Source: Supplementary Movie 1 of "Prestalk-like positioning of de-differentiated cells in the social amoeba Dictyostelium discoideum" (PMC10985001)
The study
The authors starve AX4 cells to the slug stage (18 h on non-nutrient agar), dissociate the slugs mechanically, feed some of the cells with bacteria for 3 or 5 h (refed, RF) and leave others unfed (NF). They mix cells, replate them without nutrients under a thin agar sheet in a glass-bottomed dish, and follow by confocal microscopy what becomes of each kind of cell.

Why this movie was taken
It is the control, NF+NF, with no refed cells. NF cells carrying two cell-type markers are mixed with NF cells carrying none. Green is pspA-GFP, marking cells of prespore origin; magenta is ecmAO-RFP, marking cells of prestalk origin. Unmarked cells are seen only in bright field, which is merged with the fluorescence in a single panel. One image every 12 s; the printed clock (h:min) runs from 00:00 to 00:46. The time between plating and the first frame is not stated for this file. Scale bar 50 µm.

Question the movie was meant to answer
In a mixture without refed cells, how does the arrangement of the cells change over time after replating, and where are the cells of each marker type found?

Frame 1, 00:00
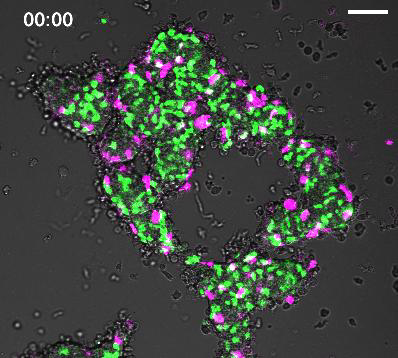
Dissociated slug cells have already gathered into tissue-like masses by the first frame, mostly lobed and loosely joined around a cell-free gap. In an intact slug, prestalk cells occupy mainly the front and direct movement, while prespore cells fill most of the rear. Mechanical dissociation destroys that layout but not immediately the cells' identities. In other work, cells dissociated from slugs can still relay cAMP and move toward it, and a difference in chemotaxis between prestalk and prespore cells helps sort them in mounds (PMC6345914). Disaggregation plus food makes cells dedifferentiate (PMC7190356); this control asks what happens when none were refed, so any separation here cannot be blamed on a difference in feeding.

The cell types are intermixed but not randomly placed. Cells with pspA-GFP are numerous throughout the masses, while fewer ecmAO-RFP cells lie singly or in small clusters, with no single prestalk tip. More than half of the ecmAO-RFP signal already lies within 8 µm of the edge of the labelled tissue, against about a third of the pspA-GFP signal, so some outward placement probably arose before imaging. Unmarked cells are visible in the rims and between labelled cells, but their type is unknown. White spots probably reflect overlapping cells, although co-expression is possible. Few labelled cells remain alone outside; whether these masses will compact, merge or sort further is still open.

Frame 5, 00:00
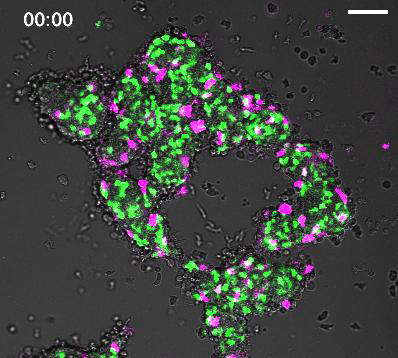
The cells are making local shape changes and swapping position with neighbours, but no further sorting is visible. Less than a minute has passed, time for a Dictyostelium cell to crawl about one cell length. Most of the apparent displacement is shared by the masses and the isolated debris, so it is field drift, not collective migration.

Relative to their neighbours, ecmAO-RFP cells bordering the central gap change from a stretched, nearly continuous strand to a more compact group, consistent with actomyosin-driven retraction, though a slight change of focal plane could contribute. Unmarked cells also shift along the gap's lower rim, which pulls back slightly, and slender objects inside the gap are probably single, elongated amoebae. Deeper in the tissue, pspA-GFP cells change outline while staying among the same neighbours, probably because adhesion and crowding restrict them.

Prestalk-origin cells remain scattered, without a common heading or a tip, so the mixture is motile and keeps its loose outward bias.

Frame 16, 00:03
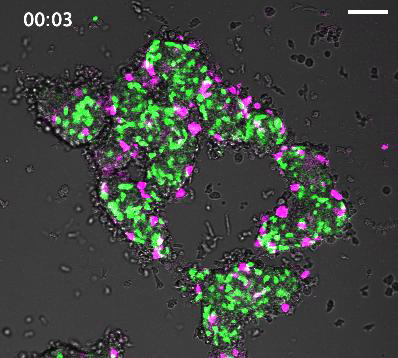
The cells are now rearranging inside the masses, and some are crawling freely, though neither activity visibly separates the types further. One ecmAO-RFP cell or small cluster in the lobe beside the central gap shifts steadily past its pspA-GFP neighbours to the gap-facing margin, about 10 µm in three minutes. It may be an early outward move, but one case is not a trend: other ecmAO-RFP clusters, including the large one at the gap's corner, keep their places.

Several pspA-GFP cells lengthen, and those under the upper lobe's edge lie parallel to it. In the arm beside the gap, cells of both types draw out into short chains, probably following one another through crowded tissue; cAMP guidance is plausible but not shown.

Inside the gap, an unmarked, polarised amoeba moves toward the lower mass at several µm per minute. The gap stays open, and no tip has formed.

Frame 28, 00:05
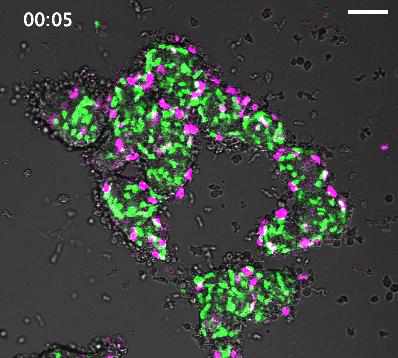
The cells keep exchanging neighbours, and some ecmAO-RFP cells now form small local groups, while the masses as a whole stay mixed. In the cleft where the upper lobe meets its neighbour, scattered ecmAO-RFP cells draw together into an arc within about two minutes. Deeper in the central lobe, one comes to lie beside another, extending a short line toward the cluster at the gap's corner. Preferential adhesion between like cells, a shared cAMP cue or chance meetings could each explain this; cells entering the focal plane may add to it.

The ecmAO-RFP cells already on the gap-facing margin of the central lobe stay there, consistent with edge positions being retained, but others remain deep inside. Many pspA-GFP cells are elongated, and those in the small lobe of the upper arm curve around its perimeter, perhaps through crowding or circulating movement, though no sustained rotation is evident. The gap persists and no prestalk tip has formed.

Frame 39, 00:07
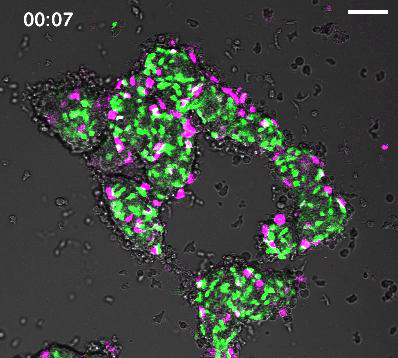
The cells are rearranging faster than they sort: groups of one type form and break up within about two minutes. The arc of ecmAO-RFP cells in the cleft stretches into a broken line toward the gap's corner, beside elongated pspA-GFP cells, so both types probably share a local path. Another ecmAO-RFP cluster, on the upper lobe's flank, splits into separate cells. This weakens the idea that stable like-to-like adhesion built these groups, though cells leaving the focal plane could contribute.

Edge positions last longer. The ecmAO-RFP cells at the central lobe's gap-facing margin and in the corner cluster stay, and those along the upper arm's outer rim join into a denser row. Many others remain inside.

In the upper arm, pspA-GFP cells curve around a darker centre, while the neighbouring lobe's curve opens out. The small lobe across the gap rounds up behind a clearer cleft, perhaps through cortical tension and cohesion; unmarked cells may still bridge it.

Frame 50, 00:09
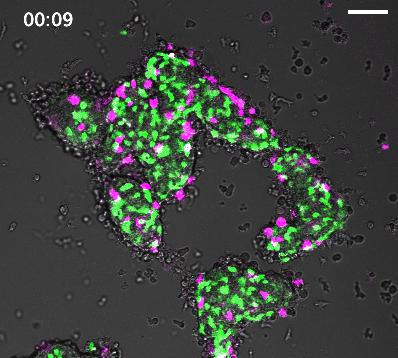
The cells keep remodelling the masses, and edge-held ecmAO-RFP cells now align with the tissue boundary. On the upper arm's outer rim, the row seen before draws out within the first minute into a nearly continuous strand parallel to the edge, then holds. These cells may be crawling head to tail along the margin, or adhering and being stretched by it; the strand persists longer than the interior groups did. The corner cluster and the pair at the central lobe's tip also remain.

This is not exclusive sorting: in the same arm, pspA-GFP cells gather into an elongated band on the gap-facing side and partly fill the formerly darker centre, so sustained circulation is still unproven. Many ecmAO-RFP cells remain inside the central mass.

Across the gap, the cleft behind the small lobe closes late in the interval as pspA-GFP cells come to occupy the junction. The earlier rounding was therefore transient, not lasting separation; renewed cell-cell adhesion probably helps rejoin the lobes, though unmarked cells may have bridged them throughout.

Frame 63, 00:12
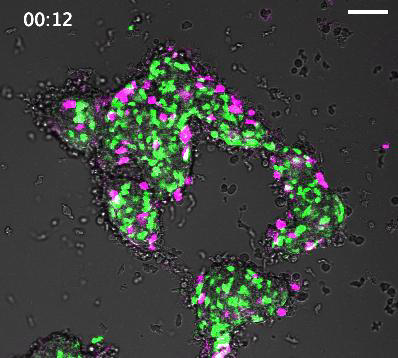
The ecmAO-RFP cells at the tissue edge keep their place but not their arrangement. On the upper arm's outer rim, the strand shortens and breaks within about two minutes into a compact clump and separate cells, still mostly at or near the margin. The strand itself was therefore transient, and what lasts is edge occupancy. Cells probably pull in their extended ends and loosen contacts without leaving the border.

Beside the gap's corner, the ecmAO-RFP cluster tightens, while a doubly labelled body below it elongates along the margin. Both signals stay together as it changes shape, which one co-expressing cell, two stacked cells or engulfed material could all produce.

Prespore-origin cells also occupy edges: in the mass across the gap, pspA-GFP cells draw out into a curved file along the outer rim. Unmarked, elongated amoebae line up inside the gap, probably following one another. No tip or type-exclusive zone has formed.

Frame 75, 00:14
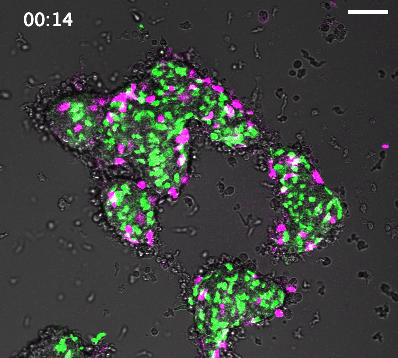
Labelled cells are leaving the junction between the upper arm and the mass across the gap, while unmarked cells stay there, so the bridge is changing its cells rather than breaking. The pspA-GFP cell spanning the junction moves into that mass, while those at the arm's end draw back several µm and pack into a rounded group. Cortical contraction and cohesion within each mass, together with crawling, could pull labelled cells inward; why the unmarked ones stay is not shown.

The ecmAO-RFP clump on the arm's outer rim breaks up: some cells stay spaced along the margin, while one lies slightly inward, overlapping pspA-GFP signal. Edge occupancy therefore persists without being permanent for each cell. Other ecmAO-RFP cells line up in the cleft beside the outlying lobe, perhaps using it as a path.

The doubly labelled body below the corner cluster resolves into at least two parts, which favours closely stacked cells over one co-expressing cell. Both types remain mixed, with no tip.

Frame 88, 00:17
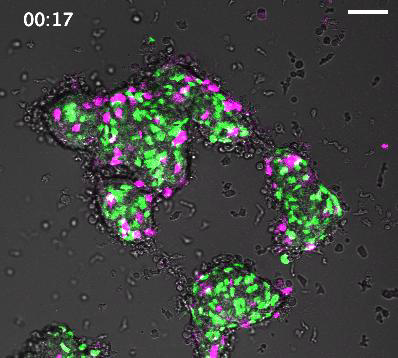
The ecmAO-RFP cells are now exchanging between interior and margin, in both directions. On the upper arm's outer flank, one that overlapped pspA-GFP signal moves outward over about two minutes and joins the cell at the rim, forming a compact clump. In the mass across the gap, the opposite happens: an ecmAO-RFP cell leaves the outer rim and moves inward, while others gather at the end facing the arm. Over all the masses ecmAO-RFP cells still lie closer to the edge than pspA-GFP cells, on average about 9 against 13 µm, so the bias is probably a balance of arrivals and departures; cAMP cues or differential adhesion could maintain it, but neither is shown.

Below the corner cluster, the doubly labelled body becomes almost purely ecmAO-RFP, further favouring overlapping cells over co-expression.

Labelled cells at the arm's end draw back roughly another 10 µm, yet unmarked cells still bridge the junction, so the masses remain linked. A pspA-GFP cell emerges at the far end of the other mass and rounds up there, showing that prespore-origin cells also reach borders. No tip has formed.

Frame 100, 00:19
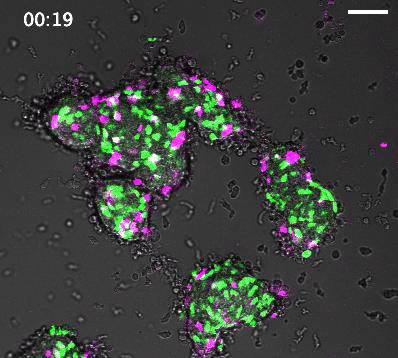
The masses are strengthening their link through unmarked cells, even as labelled cells at the arm's end draw back roughly 10 µm more. Between the upper arm and the mass across the gap, crowded unmarked amoebae form a broader, denser bridge. Crawling and cell-cell adhesion probably build it, but these cells' type is unknown.

Edge exchange goes on. The ecmAO-RFP clump on the arm's outer rim separates within the first minute; one cell stays at the margin while the other comes to lie inward beside pspA-GFP cells. At the arm-facing end of the other mass, ecmAO-RFP cells tighten into a round cluster. At that mass's far end, the pspA-GFP cell crawls steadily along the border, roughly 10 µm/min, while others form a curved file on the outer rim.

In the central lobe's tip, both labels fade from the interior, and so does one of the two ecmAO-RFP cells at the margin, probably because cells leave the focal plane rather than lose identity; the other margin cell stays bright. The types remain only partly separated, with prestalk-origin cells favouring edges.

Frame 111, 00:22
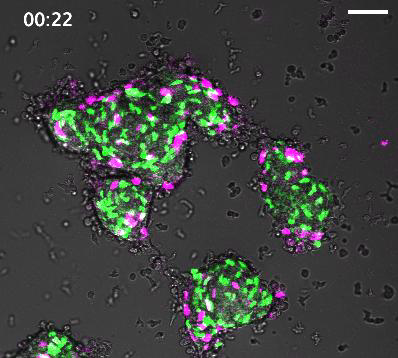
The mass across the gap gives the clearest hint yet of regional arrangement: ecmAO-RFP cells now occupy both ends, with pspA-GFP cells mainly between. At the far end, scattered ecmAO-RFP cells draw together over the first two minutes into a short band, while the border-crawling pspA-GFP cell shifts only slightly. The cluster facing the arm elongates but stays. Shared cAMP cues or type-dependent adhesion could gather such cells, but two opposite groups are not one slug-like tip.

In the last minute, pspA-GFP cells appear as a continuous stretch between the outlying and central lobes, and the curved file on the outer rim of the mass across the gap breaks up. The lowest mass simultaneously gains a flank of ecmAO-RFP cells. Such abrupt changes in separate masses probably include a focal shift, so fusion or rapid sorting cannot be inferred.

The corner cluster and the ecmAO-RFP cell at the central lobe's lower margin remain, while that lobe's interior stays poor in label. Unmarked cells still bridge the arm.

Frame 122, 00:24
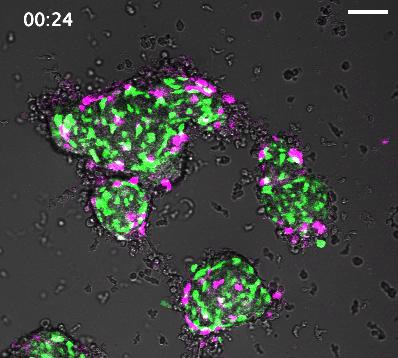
The cells are now arranging themselves around the curved borders of the rounded masses, and the lowest mass begins to turn. Its pspA-GFP cells lengthen into curved files, and its interior slides clockwise at about 2–3 µm/min, while the central mass and the mass across the gap show no comparable turn. In other work, cAMP waves rotate in loose mounds (PMC6345914), and cells following such a wave could circulate like this, though none is seen here. Along the adjoining flank, ecmAO-RFP cells thin out, partly outside the files. They have stayed for two minutes, so they are not a flicker, but the focal shift probably brought them into view. Several ecmAO-RFP cells remain inside.

In the outlying lobe, pspA-GFP cells also form a more complete ring, perhaps through crowding against the boundary.

Along the central mass and upper arm, ecmAO-RFP cells spread and join into short marginal strands again, supporting repeated edge alignment. The mass across the gap keeps ecmAO-RFP cells at both ends, while the border-crawling pspA-GFP cell rounds up at its outermost edge. This is partial regional bias within a still-mixed tissue, with no single prestalk tip.

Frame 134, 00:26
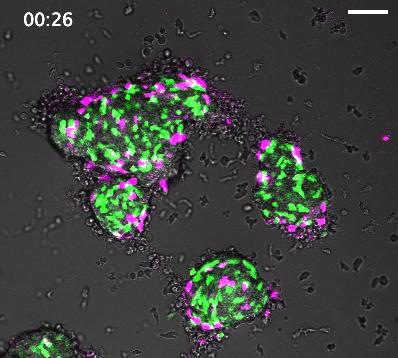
The lowest mass keeps turning clockwise in its interior, now near 3 µm/min, as prestalk-origin cells gather inside it. Over about a minute two interior ecmAO-RFP groups draw together into a central cluster, within arcs of pspA-GFP cells; the ecmAO-RFP flank outside persists and hardly moves. Shared cAMP cues or adhesion could collect the interior cells, or the turning tissue could bring them together; this group is not yet a tip.

Along the central lobe's lower border, an ecmAO-RFP cell beside the corner cluster stretches along the pspA-GFP file, then the file breaks up and both types intermingle. In the outlying lobe, pspA-GFP cells fill the former ring's interior, so that ring was transient, or partly set by focal plane.

The upper arm's labelled end draws back roughly 15 µm, and one ecmAO-RFP cell lengthens toward its outer rim, while unmarked cells still bridge the junction. The mass across the gap shortens and rounds, keeping ecmAO-RFP cells at both ends; contractility and cohesion probably drive this.

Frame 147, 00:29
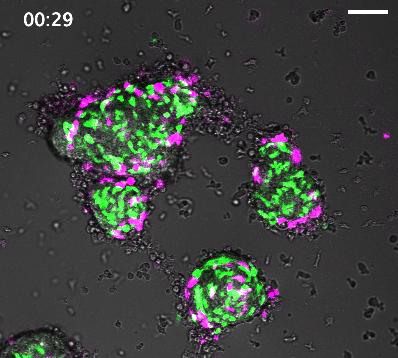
The mass across the gap now shows the clearest regional arrangement yet: its ecmAO-RFP cells form caps at both ends, with pspA-GFP cells filling most of the middle. Within about two minutes the arm-facing cluster spreads along the curved border into a cap, which then partly separates into a tip group and a shoulder group. At the far end, scattered ecmAO-RFP cells join into a marginal band. The mass also narrows at a waist, so each end could become its own organising centre, but neither is yet a proven tip.

In the lowest mass, the interior circles clockwise faster, near 5 µm/min, while its outer flank, where ecmAO-RFP cells sit, barely moves; turning therefore probably started inside and is held back where the mass touches its fringe. As it turns, the central ecmAO-RFP cluster disperses into short arcs among pspA-GFP cells, so that gathering was transient, and the pspA-GFP cells lengthen into a nearly complete ring.

The upper arm's labelled end draws back another 10–15 µm, while the bridge persists and ecmAO-RFP cells still hold the gap's corner.

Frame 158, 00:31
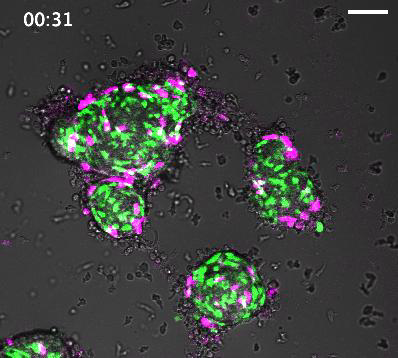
The lowest mass is circling more of its depth: the interior moves near 6 µm/min and part of the outer ring now follows. An ecmAO-RFP cell in its ring moves about 10 µm along the perimeter in two minutes, lengthening as it goes. On the opposite side an interior doubly labelled body advances a similar distance in the same rotational sense, and other interior ecmAO-RFP cells follow suit. In other work, cAMP waves rotate in loose mounds (PMC6345914), and cells chasing such waves would circle; here no wave can be seen. The ecmAO-RFP cells outside the flank stay put, so they are probably not yet part of the turning tissue.

In the mass across the gap, the arm-facing ecmAO-RFP cap rejoins into a curved arc, while the far-end band breaks into neighbouring groups; both ends stay enriched. In the cleft above the outlying lobe, ecmAO-RFP cells form a denser band. The ecmAO-RFP cells appearing inside the central mass late on may partly reflect focus.

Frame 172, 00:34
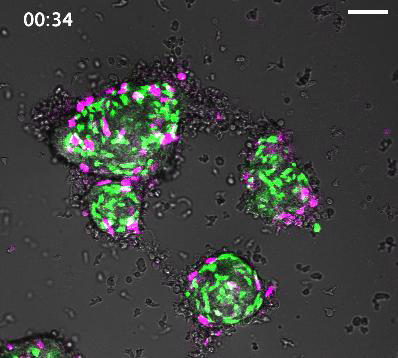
The lowest mass's rotation now reaches its rim, which moves near 5 µm/min, about as fast as the interior. Its pspA-GFP cells stretch into a nearly complete ring with curved files inside, while an ecmAO-RFP cell in the ring moves roughly 15 µm clockwise along the perimeter, faster than the field drifts. An ecmAO-RFP cell also appears on the outer flank and advances in the same sense, so the flow is beginning to recruit that flank. Head-to-tail following of circulating cAMP waves could drive this, but no wave is visible. Interior ecmAO-RFP signal gathers near the centre without forming a tip. The small outlying lobe also begins to turn clockwise, near 3 µm/min, so circling is not confined to one mass.

The mass across the gap loses its sharp arm-facing ecmAO-RFP cap, which shrinks to a spot and leaves faint, diffuse signal. Cells probably leave the focal plane, so the two-ended pattern was not stable in this optical section; the far-end group persists.

The upper arm's labelled end retracts another 10 µm or so, mostly late, as its rim ecmAO-RFP strands round into separate cells. Unmarked cells still bridge the junction.

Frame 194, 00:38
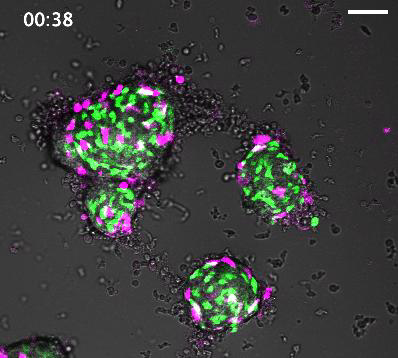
The lowest mass now rotates as a whole, interior and rim together at about 7–8 µm/min. At least four ecmAO-RFP-bearing cells around its rim advance clockwise: one passes the top at 5–6 µm/min, another climbs the opposite flank about 30 µm in four minutes, and one descends. The doubly labelled spot near the centre moves little. One ecmAO-RFP cell just outside also stays put, so tissue turns against stationary neighbours. Cells pulling on each other while chasing cAMP waves could drive this. As it turns, the pspA-GFP ring breaks into shorter cells and ecmAO-RFP cells become several times more frequent at the rim than inside, a clear but partial outward bias. The small outlying lobe keeps turning the same way, more slowly.

In the mass across the gap, the arm-facing ecmAO-RFP cap returns from about 00:36 as a compact cluster, so its earlier loss was probably focal or temporary. The mass rounds up and its waist disappears, weakening my suggestion of two organising centres; an ecmAO-RFP group also moves inward. No prestalk tip is evident.

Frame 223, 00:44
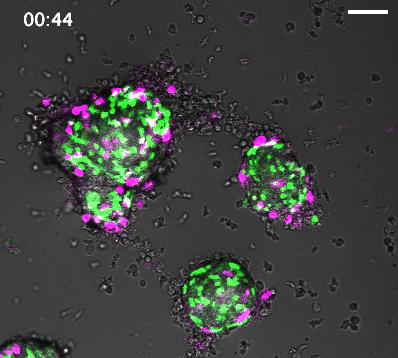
The lowest mass keeps rotating clockwise, now at its fastest: the rim averages about 10 µm/min and the interior about 8. From 00:40 its clearest ecmAO-RFP cell travels from the upper rim down the flank facing the stationary outside cell, roughly 60–70 µm in four minutes, or about 15 µm/min, so it outpaces the tissue around it. pspA-GFP cells lengthen along the same rim, so both types probably share the flow, each cell following the one ahead; cAMP waves remain unobserved.

Rotation does not hold every prestalk-origin cell at this border. Several ecmAO-RFP rim cells fade from this plane between about 00:41 and 00:43, perhaps moving above or below the optical section. The outward bias weakens but survives: ecmAO-RFP cells remain more frequent at the rim than inside, though pspA-GFP cells occupy more of the rim.

Elsewhere edge bias also persists: in the mass across the gap, the arm-facing ecmAO-RFP cap stays and separate ecmAO-RFP cells become spaced around the opposite end. In the small lobe joined to the central mass, they spread around its free end. Prestalk placement thus differs between masses, and none has a single tip.

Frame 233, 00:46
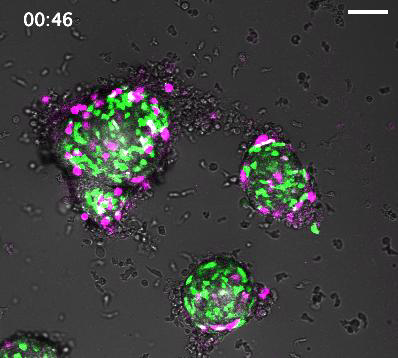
The lowest mass is still rotating clockwise when the recording ends, but more slowly: its rim averages about 7 µm/min and its interior about 4, down from 10 and 8. Its brightest ecmAO-RFP cell slides about 15–20 µm from the lower flank to the underside, at roughly 8 µm/min, about half its earlier speed, and stretches along the rim. pspA-GFP cells on the opposite flank climb in the same sense, supporting a shared flow. A weaker drive or more friction against the fringe could slow it.

The thin chain of unmarked cells linking this mass to the small lobe parts within the first half minute, and its free end pulls back toward the lobe. That is probably recoil under tension, though crawling could add to it. The broader unmarked bridge to the mass across the gap persists.

In the small lobe, the ecmAO-RFP cap at the free end thins as signal appears inside, from movement or focus. In the mass across the gap the arm-facing cap stays, but an ecmAO-RFP cluster sits centrally and a pspA-GFP cell crawls through the unmarked fringe to the far border.

Over 46 minutes, then, these unfed cells round into cohesive masses. Both types remain inside, with ecmAO-RFP cells closer to the edges throughout but never exclusively there, and no mass has a single tip.

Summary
Starved Dictyostelium slug cells, once dissociated, rebuild tissue by crawling and adhering; in other work they can still relay cAMP and move toward it (PMC6345914). At 00:00 pspA-GFP and ecmAO-RFP cells are intermixed in lobed, loosely joined masses, with ecmAO-RFP cells already somewhat closer to the edges. Until about 00:19 they exchange neighbours within minutes; small groups of ecmAO-RFP cells form and disperse, and individuals move both to and from the margin.

From about 00:14 the labelled part of the upper arm draws back toward the central mass, leaving a bridge of unmarked cells. By 00:31 most of the lobes above the gap have merged into one body, and the other masses are rounding, probably through cohesion and cortical tension. The lowest mass starts to circle at about 00:24, first inside at 2–3 µm/min; the rim joins by 00:34, rotation peaks near 10 µm/min at 00:38–00:44 and slows by 00:46. By then compact, rounded masses remain, with unmarked cells around and between them and no single prestalk tip.

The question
Partly answered. Without refed cells, the arrangement changes from irregular, connected lobes (00:00, 00:09) to rounded, compact masses (00:31, 00:46). The area holding labelled cells in this section shrinks by about 40%, while the unmarked fringe changes little. Label stays about as dense inside, so the masses probably round up in depth. Cells of both marker types stay within them. pspA-GFP cells fill much of the interior and also reach the borders. ecmAO-RFP cells are scattered, but over all masses they lie nearer the edge at every time checked: about 9 against 12.5 µm at 00:00, 9 against 17 µm at 00:29, and 8 against 14 µm at 00:46. The bias is persistent, though individual cells and caps come and go. Neither type is broadly expelled, though a few labelled cells lie outside. The movie cannot show how unmarked cells are distributed inside the masses, what happened before 00:00, whether sorting finishes later, or what happens above and below this optical section.

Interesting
The lowest mass rotates clockwise while an ecmAO-RFP cell just outside stays put, and the small lobe turns more slowly in the same sense around 00:31–00:38; the other two masses show no comparable turn. This could mean that mound-like coordination re-emerges without a tip. I am confident of the lowest mass's rotation, less so of the small lobe's, and not of the cause. Imaging a cAMP reporter, or blocking cAMP signalling, would test it.

The bridge to the mass across the gap becomes almost free of bright labelled cells by 00:31, although unmarked cells persist there. Marked and unmarked cells may differ in cohesion, or these cells may express the markers weakly; a thin layer outside the confocal plane could look the same. I am moderately sure of the pattern. Z-stacks and a constitutive label in the unmarked strain, with labels swapped, would tell.

ecmAO-RFP cells form marginal caps at opposite ends of one mass at 00:29–00:31, and the cap facing the arm disappears and returns. The caps could be competing tip precursors or passing edge groups; I am unsure. Longer three-dimensional tracking, with cAMP imaging, would distinguish them.

